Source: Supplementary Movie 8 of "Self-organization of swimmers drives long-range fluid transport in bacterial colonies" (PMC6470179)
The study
The authors grow colonies of flagellated bacteria on agar, film the motile cells near the colony edge, and ask how these cells move, both collectively and individually, and what physical interactions shape that motion.

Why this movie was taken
It is part of the single-cell experiments at low cell density. A drop (1 µL) of motility buffer was placed near the edge of a colony of wild-type Proteus mirabilis BB2000 on agar, making a liquid drop containing isolated swimming cells. Single panel, phase contrast, 20× objective, no fluorescent marker. The dark area at the top is virgin (bare) agar; below it is the liquid of the diluted colony. The black dotted line is an overlay showing the trajectory of one chosen cell; it is already drawn in full in the first frame. Recorded at 30 frames per s; the printed clock runs from 0.03 s to 1.33 s over 40 frames. Scale bar 20 µm.

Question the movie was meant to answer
How do isolated swimming cells move near the edge of the liquid, and what, if anything, happens to a cell's orientation and direction of travel there?

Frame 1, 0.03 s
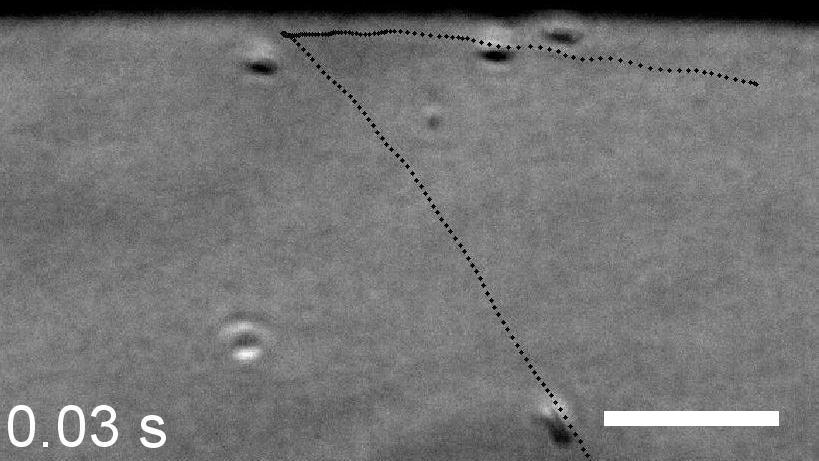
Isolated Proteus mirabilis cells are swimming in a thin film of motility buffer on agar, bounded by the agar below, the air-liquid surface above and, at the rim, the contact line with bare agar. In general, each rod is driven by rotating peritrichous flagella: a bundle pushes the cell along its long axis, balanced by drag and counter-rotation of the body. Where the film thins to a wedge, surface tension and drag from the nearby boundaries could confine and turn a swimmer. Dilution removes crowding, so the experiment asks what the edge alone does to a cell's orientation and heading.

Five cells are visible, well separated, plus one much smaller faint body that may be debris. Three cells near the rim lie roughly parallel to it, which suggests that the edge aligns them, though one frame cannot show whether they are moving. Deeper in the liquid, a ring-like cell is probably at a different depth from the others. A cell on the lower arm of the track lies obliquely, roughly along that path, and is probably the tracked one, still far from the rim. The overlay predicts a nearly straight run, a sharp turn just inside the edge, then travel along it with the sideways component reversed. Its closer dots near the corner suggest slowing, if they are evenly timed.

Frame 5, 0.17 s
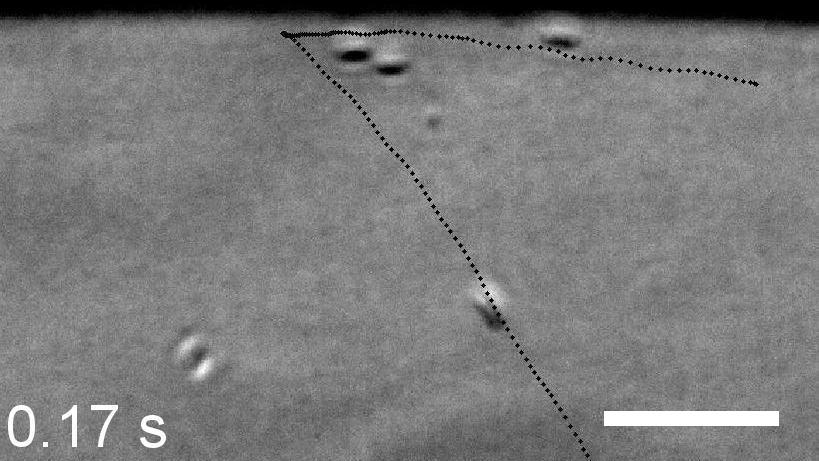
The tracked cell is swimming freely toward the rim, propelled steadily along its long axis. It covers about 15 µm in a nearly straight line, with its body roughly along the path, and it has not yet met the edge. By the printed clock that is over 100 µm/s, unusually fast for a swimming bacterium; it also passes several track dots per frame, so absolute timing needs caution.

Two rim-aligned cells show that the edge region permits travel in both directions. They approach head-on, pass side by side and continue with little deflection, so neither a steady flow nor a one-way bias explains their motion. The third stays at the rim and only wobbles, perhaps held by surface tension or friction in the thinnest liquid.

The ring-like deeper cell swims at less than half the tracked cell's pace and starts to follow an arc: its heading bends from along the rim toward deeper liquid, and its axis rotates with it. Curved swimming is usual for flagellated cells close to a surface, where body and bundle counter-rotate against it. The small faint body does not move at all.

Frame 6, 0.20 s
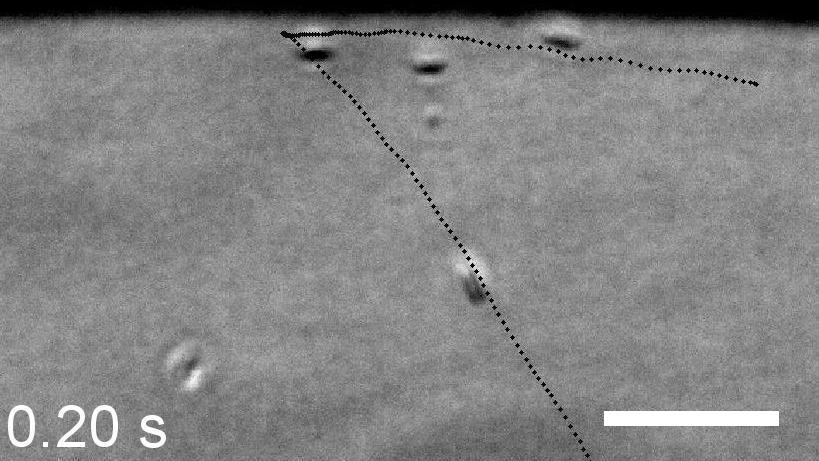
The two rim cells are now separating along the edge after their encounter, each still parallel to it and a few micrometres inside the contact line. Their motors and flagellar bundles evidently kept driving them through the close pass: each covers just over 4 µm in opposite directions, with no visible turn, so neither contact nor flow coupling between them reoriented either cell.

The tracked cell advances about 3.6 µm toward the rim in the same interval, still roughly along its axis and not yet deflected. The rim swimmers are, if anything, slightly faster, which suggests that swimming parallel to the rim at this distance costs little speed, so any strong slowing is probably confined to the thinner liquid closer in, where the third cell stays put.

All three would exceed 100 µm/s by the clock. The cell passes about four track dots per frame, so if dots mark original 30-per-second frames, true speeds would be nearer 30 µm/s, more typical of swimming bacteria.

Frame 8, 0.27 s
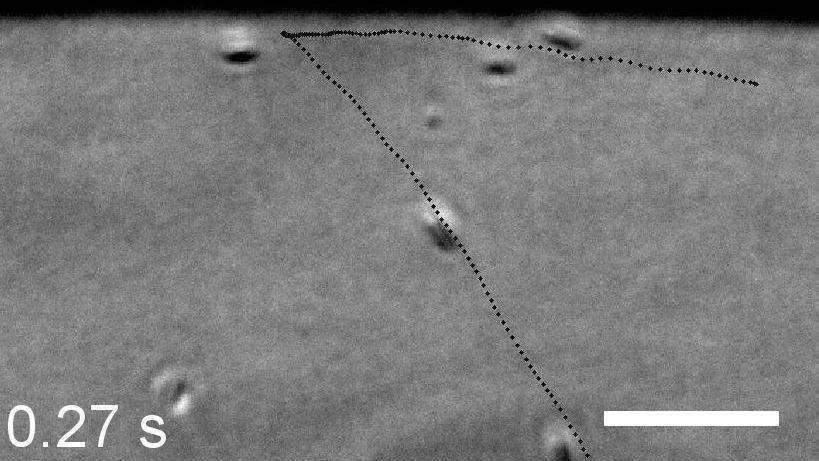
The two rim cells keep swimming in opposite directions along the edge, each covering about 8-9 µm with its axis still parallel to the rim and neither drifting toward nor away from it. Alignment therefore outlasts their encounter, and the two share an orientation along the edge without sharing a direction of travel. They run about 4-6 µm inside the contact line, while the third cell, less than 3 µm from it, stays put. Deeper liquid probably leaves room for free flagellar propulsion, whereas the thinnest part of the wedge may pin a body through surface tension or friction.

The tracked cell advances about 7 µm and is still over 20 µm from the rim, with no turn beyond a slight yaw. It is a little slower than the rim swimmers, a difference that could simply be cell-to-cell variation.

Another cell enters from deeper liquid, heading rimward. The ring-like cell moves about 3 µm away from the rim, its path still bending the same way, so cells in the bulk are not being collectively carried toward the edge.

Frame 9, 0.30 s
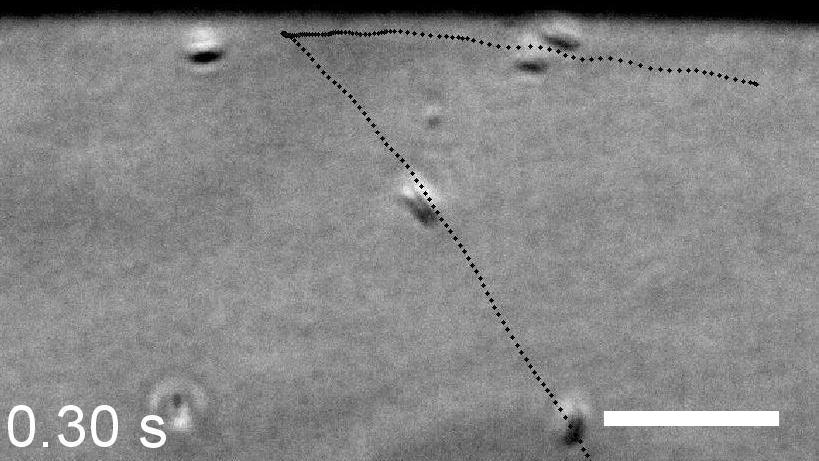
The bulk liquid still imposes no direction on these cells, and each follows its own flagellar thrust. The tracked cell advances about 3.5 µm toward the rim, its body still oblique and close to its line of travel. At roughly 22 µm from the edge it shows no turn, so any influence of the rim on heading must act over a shorter range.

The two rim swimmers move another 4 µm or so apart, still parallel to the edge. The one approaching the stationary third cell is starting to pass on its deeper-liquid side without turning, while the third cell stays put, as expected if it is held in the thinnest liquid.

The newly entered cell moves rimward but slants the opposite way along the edge from the tracked cell, which argues against a shared current. The ring-like cell advances only about 1.3 µm, roughly a third of the tracked cell's step, now heading almost straight away from the rim. Its body has swung round with its heading, so its rounder, more ringed look probably comes from the new direction of an out-of-focus body, rather than from a tilt toward end-on.

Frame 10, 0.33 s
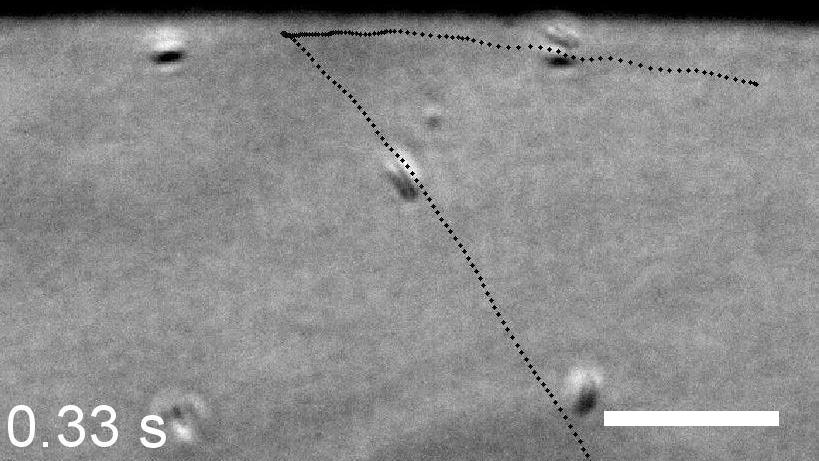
The right-hand rim swimmer is now passing the stationary third cell side by side, and its flagella keep driving it along the edge. It covers about 3.4 µm with its body still nearly parallel to the rim, and the gap between the two cell centres is only about 2.5 µm. It shifts perhaps half a micrometre rimward, too little to call attraction. The third cell is not carried along, which supports its being held in the thinnest liquid, although its changed look is probably the swimmer's phase halo overlapping it. The other rim swimmer, with no neighbour, advances about 4 µm. The slight lag of the passing cell could be extra hydrodynamic drag or just measurement scatter.

The tracked cell swims another 3.4 µm without turning and is still almost 20 µm from the edge, so no rim effect shows at that range. The newer cell keeps its own diverging rimward course. The ring-like cell moves on slowly, about 1.3 µm, and its axis has turned past perpendicular to the rim to slant the other way. It is steadily curving in the plane of the film, over 40 µm from the edge, so this turning is not an edge effect.

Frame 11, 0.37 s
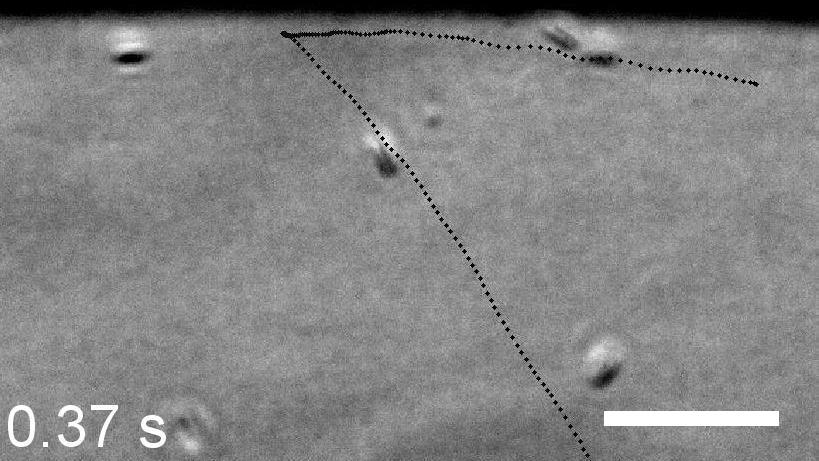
The rim swimmer has cleared the stationary cell with its propulsion and heading intact. It advances about 4.7 µm, still parallel to the edge, roughly matching the opposite-going rim swimmer (about 4.4 µm). Its lag last frame was therefore brief or measurement scatter, not lasting drag from the close pass. The third cell stays within about half a micrometre of its place, but its body now lies clearly oblique to the rim. Being held near the contact line evidently does not require strict alignment; the pass may have turned it, although it wobbled earlier and the swimmer's halo masked it.

The tracked cell swims another 3.3 µm rimward, still about 17 µm away and unturned. Its image shortens, probably as the body tilts or wobbles against its rotating flagella. The newer cell covers about 3.6 µm while its axis swings toward parallel with the rim. At about 40 µm away, this is more likely intrinsic wobble or yaw than edge alignment, so body angle alone is a weak sign of a rim effect.

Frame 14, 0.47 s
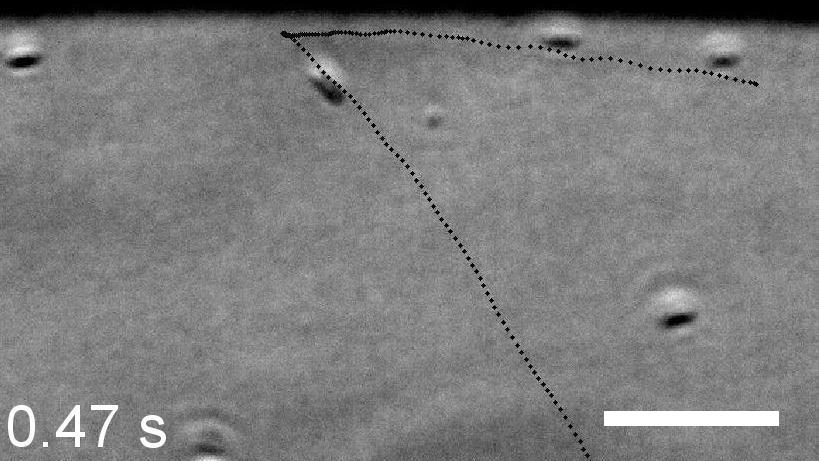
The tracked cell is still under full flagellar drive as it nears the edge, covering 10-11 µm at an unchanged pace to within roughly 8-9 µm of the rim. Its image lengthens again, so its earlier shortening was probably a passing tilt. Its body swings from steeply oblique to about 35° from the rim while its path, already slightly flatter than at the start, bends little further, so this could be early rim torque or ordinary wobble.

The newer cell makes that ambiguity real: about 34 µm from the edge, its body keeps rotating toward parallel and its course now flattens too. I was wrong to favour wobble for its swing; it is truly turning, probably through intrinsic path curvature or hydrodynamic coupling to the agar or air surface.

The pinned third cell stays oblique after the swimmer has gone, then returns to near-parallel in one frame. This suggests confinement there favours alignment but permits brief departures. The two rim swimmers travel on, about 12 and 14 µm, still aligned.

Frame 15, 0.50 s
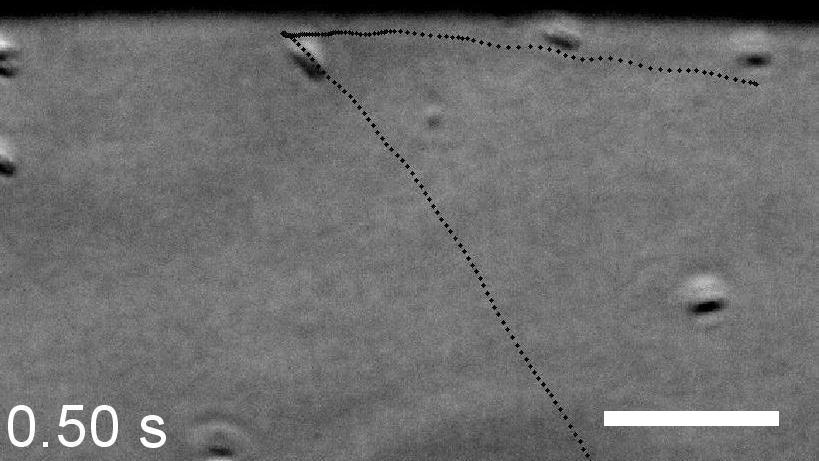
The tracked cell is still being pushed at full speed into the thinning edge. It covers about 3.4 µm, as before, and its centre is now roughly 6 µm from the rim with its leading end closer still. It is not braking, and its body lies about 35-37° from the rim, no flatter than in the previous frame, so the recent flattening has not progressed. A weak early torque cannot be excluded, because the path has bent by several degrees, but the bend is toward the cell's present sideways direction and wobble gave similar body angles much further out. Any strong capillary or steric turning must act within the last few micrometres, probably where the film becomes too thin for the body.

The pinned third cell is oblique again without a swimmer alongside, so its angle fluctuates by itself, perhaps from continuing flagellar activity, and the earlier pass need not have turned it. The newer cell swims on about 3.5 µm, its rotation nearly stopped and its course still slanting rimward. One rim swimmer continues aligned, while the other reaches the edge of view, where at least one further cell appears deeper in the liquid.

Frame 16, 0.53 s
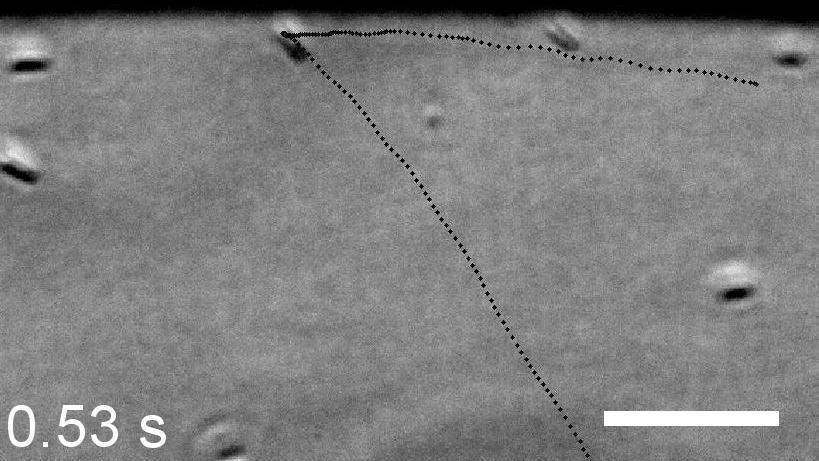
The tracked cell's flagella are still driving it into the thinning wedge, but the edge has not yet turned it. It covers about 3 µm, only slightly slower than before. Its centre is now about 4 µm from the rim and its leading end within about 2 µm, yet its body remains at 35-40° to the edge, unchanged over the last few frames. With the front almost at the track's corner, any strong reorientation has to start within about a body length of the contact line. That fits contact or capillary confinement of the front end better than long-range hydrodynamic attraction, though the turn itself is not yet visible.

The pinned cell tilts further from the rim with no neighbour alongside, so confinement near the contact line does not enforce alignment. A newly entered swimmer runs parallel about 5-6 µm inside the rim, opposite to the one that just left and the same way as the remaining rim swimmer, which advances about 4 µm. The newer bulk cell keeps slanting rimward, with its body slightly flatter than its course.

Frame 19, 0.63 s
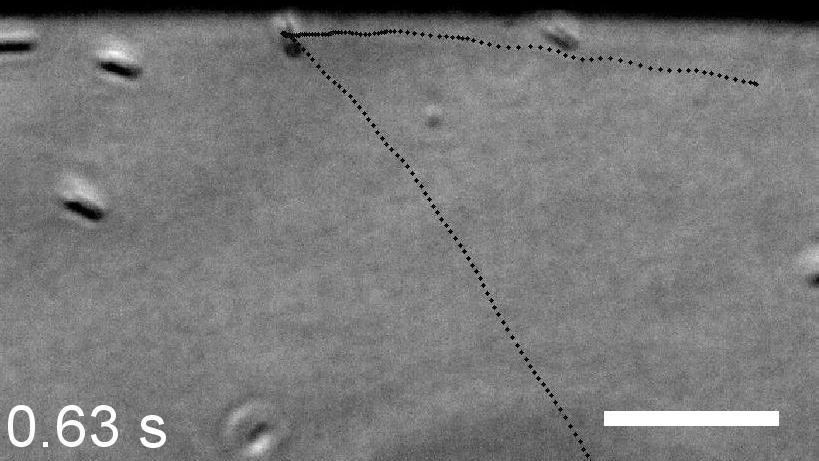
The tracked cell has stalled at the contact line. After covering 3-3.5 µm per frame, it now shifts less than about 1 µm over three frames, with its front end at the edge. The braking is abrupt and happens within about a body length, probably because the liquid surface presses the front down where the film is thinner than the body, so that thrust can no longer overcome capillary force and friction. The edge has stopped the cell without aligning it: its body stays oblique, then looks shorter and steeper in the last frame. That could be the start of a pivot, out-of-plane tilt or wobble.

Other swimmers keep full speed. The parallel one covers about 10 µm while its axis rocks from frame to frame, and another enters only about 3 µm inside the rim, so the free-swimming lane reaches closer to the edge than I suggested. A third swims obliquely away from the rim. The newer bulk cell's course flattens nearly 30 µm out, again without edge contact. The pinned cell stays oblique.

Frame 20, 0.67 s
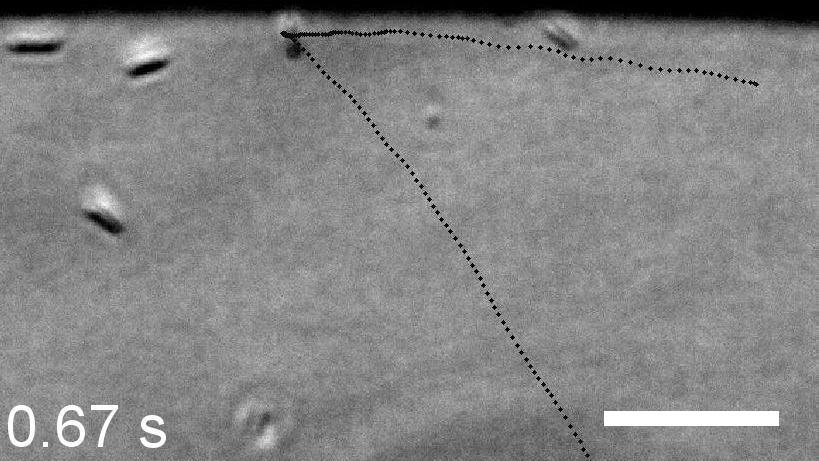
The tracked cell is pivoting while stalled at the contact line. Its centre moves no more than a few tenths of a micrometre, but its faint rim-side end, which leaned toward its old direction of travel one frame ago, now points almost straight at the edge, so its axis has rotated roughly 10-15° to about perpendicular. The edge is turning the cell first away from alignment, steeper rather than flatter. Continued thrust against a held front end could drive this, though its flagella cannot be seen. The pinned third cell also stays oblique.

The swimmer about 6 µm inside the rim swings its body roughly 30°, from pointing slightly away from the edge to slightly toward it, yet travels about 3.2 µm nearly parallel to it. This is probably wobble as the body counter-rotates against an off-axis flagellar bundle, undersampled at this frame rate, rather than steering. The newer swimmer, about 3 µm from the rim, covers a similar distance almost exactly parallel. Its steadiness could reflect tighter confinement or its longer body, now fully visible at 6-7 µm.

The oblique swimmer continues away from the rim, about 2.7 µm along its axis, so the bulk still imposes no common heading.

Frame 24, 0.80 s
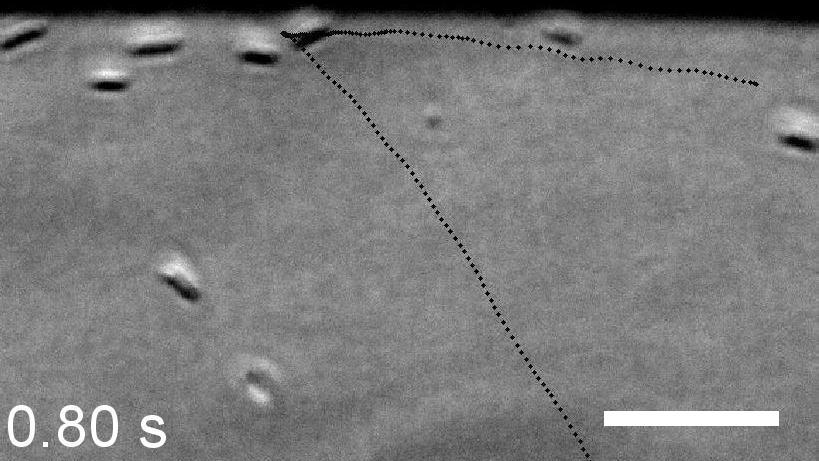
The tracked cell now swings through perpendicular and on to its new side. It pivots almost on the spot at the contact line before swimming off. Its axis slants the opposite way within one frame, then flattens steadily to about 25° from the rim, the image lengthening while the centre shifts only 2-3 µm along the edge. The end nearest the rim stays nearest it throughout and now points along the new course, so this is a forward turn rather than backing out on reversed flagella. Continued thrust against a held front end would plausibly supply the torque, though the flagella cannot be seen.

A neighbour closes to about 6 µm only late in the pivot, so a collision did not cause it. This swimmer rocks yet advances about 13 µm. A quick follower has entered behind it, 6-8 µm inside the rim. Another, newly entered about 2.5 µm from the rim, swings oblique, so tight confinement alone cannot explain the long cell's steadiness. A further cell enters travelling the opposite way.

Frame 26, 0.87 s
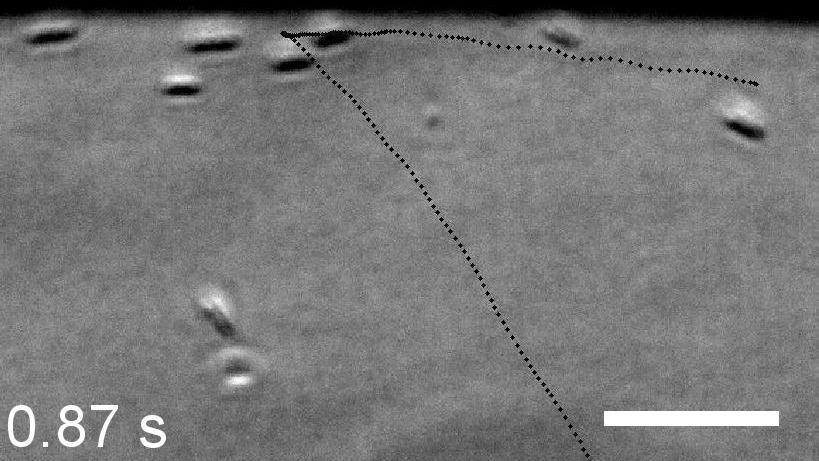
The tracked cell is now creeping away from the pivot point along the rim, about 2-3 µm over the interval, roughly a third of its approach speed. Its body stays about 25-30° oblique for one frame, then flattens to about 15° or less. Alignment is still being completed as the cell moves, probably as thrust slides its body along the liquid boundary while capillary force and friction still hold it back.

The neighbour catching up on its deeper-liquid side slows to about 2 µm per frame, shifts nearly 1 µm inward and rocks toward the rim. Flow or flagellar interference between the pair is plausible, and could also affect the final alignment, though the reversal began earlier.

Two other rim-parallel swimmers keep 3-4 µm per frame, so the slowing is local. A newly entered rim cell also flattens, whereas the pinned cell's angle still fluctuates without travel. Deep in the liquid, the oblique swimmer keeps heading inward, while the ring-like cell has now come round most of a circle 10-12 µm across at about 1.3 µm per frame. In other work, E. coli circles like this beside a surface, with a handedness set by how slippery the surface is (PMC4438609), so the ring-like cell is probably close to the agar or the air surface.

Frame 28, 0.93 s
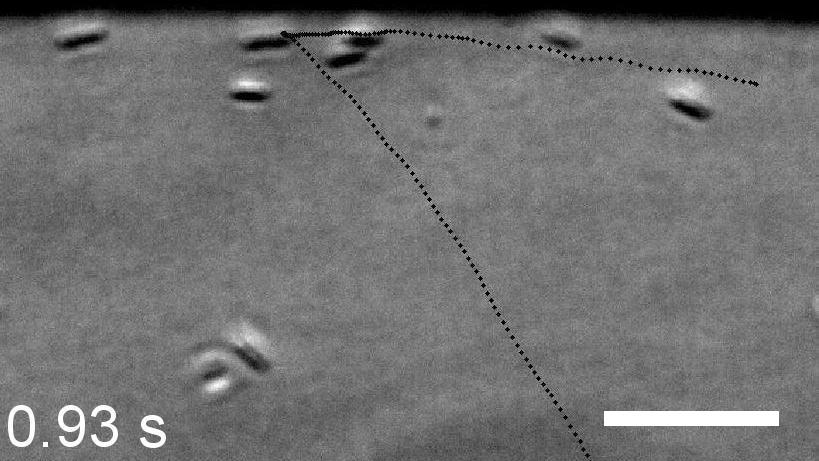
The tracked cell has largely escaped the braking at the contact line and now swims along the rim. It covers about 1.5-2 µm per frame, roughly half its approach speed, as its body flattens to within about 10° of the edge. The sharp reversal of its sideways motion is ending in a slide along the boundary, probably because thrust is now directed along the film's edge rather than into it.

The neighbour recovers to about 3 µm per frame while closing to within 3 µm and continuing to rock. Since both cells speed up as they draw closer, the flow or flagellar interference I suggested now looks weaker.

Another rim-aligned cell, about 2.5 µm from the edge with nobody alongside, is also slow, at under 2 µm per frame, whereas one about 8 µm inside manages nearly 4. That fits extra drag in the thin wedge, though cells also differ in speed. The pinned cell tilts to and fro without travelling. In the bulk, the oblique swimmer passes beside the ring-like cell without turning.

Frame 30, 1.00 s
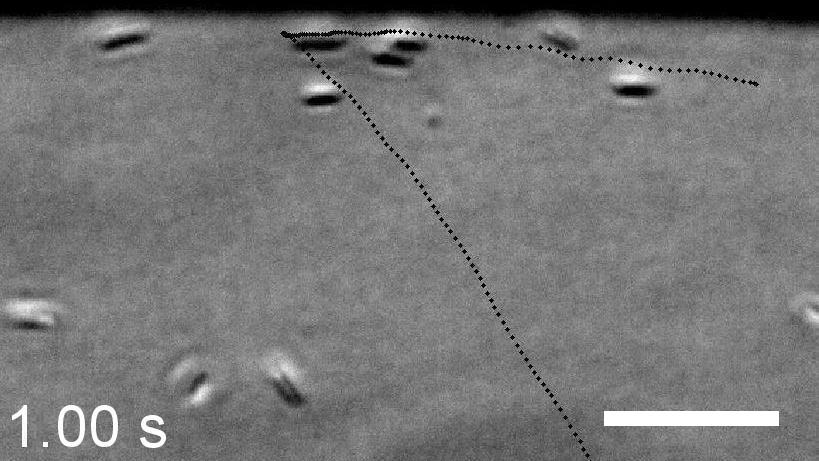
The tracked cell keeps regaining speed as it swims along the rim. It covers about 2 and then nearly 3 µm per frame, close to its approach speed, as its body settles almost parallel about 3 µm inside the edge. With its thrust no longer aimed into the wedge, little of its drive is probably lost to capillary resistance.

The neighbour draws alongside instead of overtaking, about 2.5 µm away, and swings from pointing rimward to slightly inward. The bodies briefly appear to touch, so contact or flow coupling may contribute, but neither is stopped.

Two other rim swimmers at similar depth manage about 3 and 2.3 µm per frame. Wedge drag alone therefore does not set speed as I implied, and cells differ too.

The opposite-going swimmer flattens from about 25-30° to nearly parallel while still about 8 µm inside, without stalling. This alignment needs no pivot at the contact line; hydrodynamic turning or ordinary wobble could explain it. The pinned cell stays put, and the oblique bulk swimmer separates from the ring-like cell.

